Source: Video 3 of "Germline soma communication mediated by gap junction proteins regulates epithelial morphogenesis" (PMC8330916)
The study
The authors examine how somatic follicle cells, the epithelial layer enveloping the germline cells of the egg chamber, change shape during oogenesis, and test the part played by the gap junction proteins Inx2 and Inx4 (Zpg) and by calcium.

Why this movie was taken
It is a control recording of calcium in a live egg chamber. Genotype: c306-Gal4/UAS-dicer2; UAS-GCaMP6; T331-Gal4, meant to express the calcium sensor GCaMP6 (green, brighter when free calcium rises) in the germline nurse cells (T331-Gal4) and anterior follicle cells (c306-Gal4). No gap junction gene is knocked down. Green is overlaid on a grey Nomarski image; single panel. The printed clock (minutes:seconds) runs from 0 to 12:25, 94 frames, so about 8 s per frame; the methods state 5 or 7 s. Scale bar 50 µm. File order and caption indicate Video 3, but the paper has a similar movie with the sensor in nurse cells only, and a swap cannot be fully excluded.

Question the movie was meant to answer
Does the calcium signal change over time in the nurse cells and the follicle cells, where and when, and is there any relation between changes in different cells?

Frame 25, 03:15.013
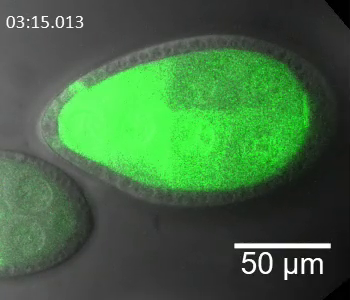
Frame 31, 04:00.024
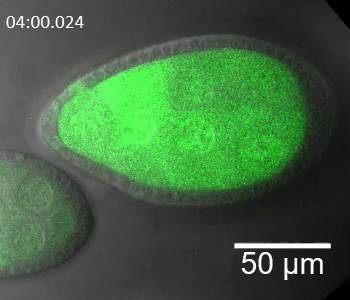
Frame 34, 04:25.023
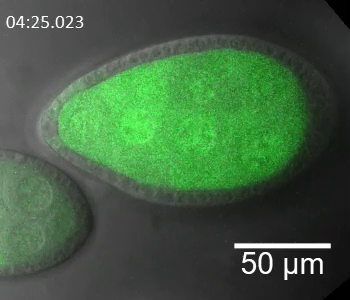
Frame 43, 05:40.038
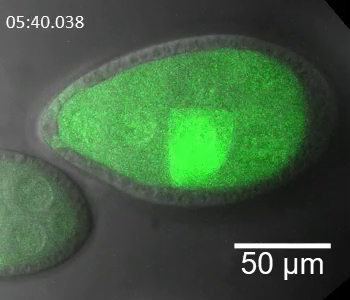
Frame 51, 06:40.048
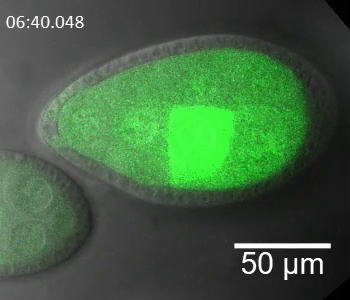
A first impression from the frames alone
A posterior strip flashes repeatedly and may mark a starting site for posterior germline rises. Seen: the strip brightens at about 195, 460, 595 and 690-700 s. At 195 s the weak posterior rise spreads inward from it, at 595 s it lights in the same frame as the upper posterior cell, at 690-700 s it brightens almost alone, and about 30 s later the lower posterior cell fires, its anterior-lateral corner lagging, so that wave may have begun nearer the posterior. At 460 s, however, it follows the cells. Inference: it could be a sliver of oocyte, a hotspot of calcium entry or release, or a posterior follicle or polar cell process carrying sensor. A pacemaker-like role is possible but not shown.

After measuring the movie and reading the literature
Posterior strip flashes, but no starting site shown
In one fly egg chamber, a thin strip at the rear tip briefly lit up with calcium four times; it may be the edge of the young egg cell, but it kept no fixed order with its neighbours (clearly first in one of four flashes), so it is not shown to start their signals.

The needed identity test, an oocyte marker with z-stacks, cannot be run on these files; what follows is inference on that point.

The strip itself is real. In one chamber a sliver about 3 µm deep and at least 18 µm long, between germline and posterior follicle layer, brightens in a single frame at 195, 460, 595 and 690 s, the four largest steps in its trace. The same measurement around the whole outline finds this repeated pattern only at the pole, and also detects the visible anterior flashes. The strip is dark when both posterior nurse cells brighten at 450 s and bright when both are quiet at 690 s, so focus, blooming or a nurse-cell edge fit poorly.

What is it? The middle and basal follicle layer barely changes. In germline-only S4, a nucleus-free posterior crescent flashes twice while the follicle layer beside it does not change. I therefore favour the oocyte's edge in a thick optical section (pinhole 3.5 AU), at 58%. Several results go against this. c306 marks a few posterior-pole follicle cells (S7 Fig D), and S5 has a green patch there. The lit strip bulges beyond the extrapolated outline. The two S4 flashes stay in different parts of the crescent, and S2's dim posterior zone shows no flash of its own. S5 cannot serve as a negative because its germline signal is nearly absent. Posterior follicle apices remain a serious rival at 29%.

Does it start posterior waves? Of four flashes, one shows an inward gradient, though both cells were already rising; one follows the cells; one ties, with the upper cell's rise centred inside that cell; one is solitary, 40 s before the lower cell fires. The lower cell also rises once without it. Coincidence exceeds shifted timings (p = 0.03, four events, onsets chosen post hoc), without a consistent leader. In S4 one of two flashes preceded a modest rise in an already-rising neighbour. No cause was tested; a pacemaker is not shown.

The source text, Figs 7, 8 and 9, S7 Fig and the genotype table do not report it. The nearest paper is the source itself, with nurse-cell and anterior follicle flux; PMC5256874 covers follicle waves and PMC4400597 a posterior-starting wave in mature eggs. What is left is modest: brief posterior flashes in two chambers, perhaps the oocyte behaving like its sister nurse cells.

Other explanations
1. Apical ends of posterior follicle or anchoring cells carrying c306-driven sensor (about 29%, raised after viewing S7 Fig D). For: c306 marks a few pole follicle cells at stage 10; S5 has a steady green patch there (21 against 9 in lateral follicle cells); the strip bulges outward; anchoring cells extend filopodia into the oocyte (PMC10883949, stage 9-10). Against: cytosolic sensor should fill the cell height, as the S5 patch spans middle to basal depth and the S3 anterior flash at f35 fills its layer (+23 to +68 over x44-59), but here the basal layer stays dark; the S5 patch hardly varies (SD 2.3).
2. Edge or subcortical hotspot of a posterior nurse cell (about 9%). For: S2 f55 shows a posterior lobe beside a nurse nucleus jumping (+41) with that cell. Against: here the strip is independent of both cells at f57 and f87, and spans both.
3. Focus, drift, blooming or display artefact (about 4%). Against: only the pole jumps repeatedly in the rim scan; nurse-cell glow at f57 does not light it; codec frame-difference spikes fall at f31, f61 and f91. Codec blocks do square off its shape.

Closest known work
Nearest: PMC8330916 (opened): sporadic nurse-cell and anterior follicle flux in this very movie. Left as new: only the brief flashes of a separate posterior compartment, in one chamber, plus two related flashes in S4.
PMC5256874 (opened, passages): Inx2-dependent calcium waves in outer follicle cells, never seen in polar cells. Same sensor and driver; somatic. Weakens a polar-cell origin.
PMC4400597 (opened, passages): one calcium wave in mature activated eggs, starting at the posterior pole in 69%. Same pole; different stage and trigger.
PMC10883949 (opened, passages): posterior anchoring cells with filopodia into the oocyte; no calcium imaging in the passages read.
PMC2631599 (opened, passages): innexin 4 in the oolemma up to stage 8; gap junctions link oocyte, nurse and follicle cells. A route, not a signal.
PMC7341674 (opened, passages): voltage and pH sensors in follicle epithelium; not this event.
Searches returned no report of oocyte or posterior flashes in growing egg chambers; coverage is open titles and abstracts only.

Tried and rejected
Strip as pacemaker: unproven because of inconsistent order. Regression of strip on neighbouring cells: peaks only 2-4.4 MAD, so it does not by itself isolate all four flashes; flashes entered the fit and saturated cells distort it. Outline extrapolation: too brightness-dependent, and leans to the follicle rival. S2 rise at f55: a lobe beside the posterior nurse nucleus rising with that cell, not a strip. Rim scans of S4 and S2: no repeated polar jumps like S3's; mostly rims of firing nurse cells. S5 as a negative control: dropped, germline signal too low.

